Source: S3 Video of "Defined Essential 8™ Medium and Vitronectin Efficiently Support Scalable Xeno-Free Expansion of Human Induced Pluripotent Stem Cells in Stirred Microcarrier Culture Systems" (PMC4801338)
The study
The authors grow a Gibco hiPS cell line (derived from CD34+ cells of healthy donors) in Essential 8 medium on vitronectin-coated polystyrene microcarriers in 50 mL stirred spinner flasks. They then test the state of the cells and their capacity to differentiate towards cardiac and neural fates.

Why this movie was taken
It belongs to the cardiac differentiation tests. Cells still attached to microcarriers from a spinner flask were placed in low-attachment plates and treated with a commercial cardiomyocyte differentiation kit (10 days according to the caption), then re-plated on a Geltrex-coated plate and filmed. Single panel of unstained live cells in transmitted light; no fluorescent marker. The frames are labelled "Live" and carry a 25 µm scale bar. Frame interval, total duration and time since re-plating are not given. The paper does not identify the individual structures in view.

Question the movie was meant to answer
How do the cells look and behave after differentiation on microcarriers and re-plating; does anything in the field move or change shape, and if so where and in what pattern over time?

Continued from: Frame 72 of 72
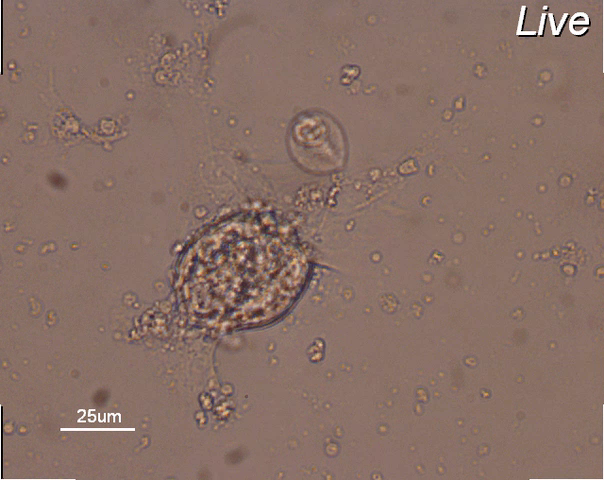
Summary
Human iPS-derived cells in one compact aggregate, about 45 µm across and anchored by thin processes, behave like electrically coupled young cardiomyocytes. The aggregate contracts with onsets at frames 7, 23, 38, 54 and 69, 15 or 16 frames apart. Each time, curved interior bands break into coarse granules within one or two frames. The margin facing the smooth neighbour draws in by about 1 µm. The opposite end, beside the loose cell clump, also draws in, and the flank opposite the attached process bulges outward. Shortening is held for about four to five frames, eases slightly, then is released by frames 11, 27, 43 and 59, with a short settling tail of about three frames. The aggregate then stays in the same resting texture until the next onset. The fifth contraction is still held at frame 72.

In cardiomyocytes generally, slow depolarisation carries the membrane to threshold (PMC8245366), calcium enters, internal stores release more, and sarcomeres shorten until calcium is removed. Gap junctions would synchronise the cells, while matrix attachments resist and restore shape. None of this machinery is imaged. Nearby granules are tugged by about 0.6 µm and the smooth body by about 0.3 to 0.4 µm at every beat, and both recoil at release; neither contracts on its own.

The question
The movie answers the behavioural question clearly, and cell identity only partly. Movement is concentrated in the anchored aggregate, which repeatedly contracts and relaxes in a regular rhythm. Frames 22–29 show one cycle, frames 36–46 and 53–62 show two more, and 68–72 show the last onset and hold. Distant debris stays still, so stage motion or refocusing cannot explain it. The surrounding granules, strand and faint spread material move passively toward the aggregate, less so farther away. Few spread cells remain, and abundant granules suggest cell loss. Spontaneous beating strongly favours cardiomyocytes, but no marker confirms it. Beats per minute and the proportion of cells that became contractile cannot be obtained from this field.

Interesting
1. The aggregate shortens along one direction and bulges in another. The margin facing the smooth neighbour and the end beside the loose cell clump both draw in by about 0.8 to 1 µm, the flank opposite the attached process moves out by about 0.75 µm, and the margin below that process moves only about 0.1 µm. This repeats in all five beats, so the pattern is fairly certain. Aligned contractile cells, constant cell volume and firmer anchorage below the process could each contribute. Traction force microscopy followed by staining for troponin T, sarcomeric actinin and vinculin would separate these.

2. The rhythm is as regular as the movie can show. Intervals are 16, 15, 16 and 15 frames, and each complete contraction spans three different images. About one frame in three repeats the one before, which accounts for the apparent differences in duration, so no beat-to-beat variation can be claimed. A single dominant pacemaker region would fit, but small irregularities would be missed. Longer, timed voltage and calcium imaging would test it.

3. The smooth body slowly moves and changes appearance besides its beat-linked tug. It drifts sideways by about 1 µm between frames 2 and 15 and about 2 µm by frame 57, then nearly stops, while its edge and interior come into sharper focus and the debris around it does not change. It may be rolling, settling onto the matrix or remodelling; the drift is fairly certain, the cause is not. Z-stacks with viability and membrane dyes, with and without blebbistatin, would help.

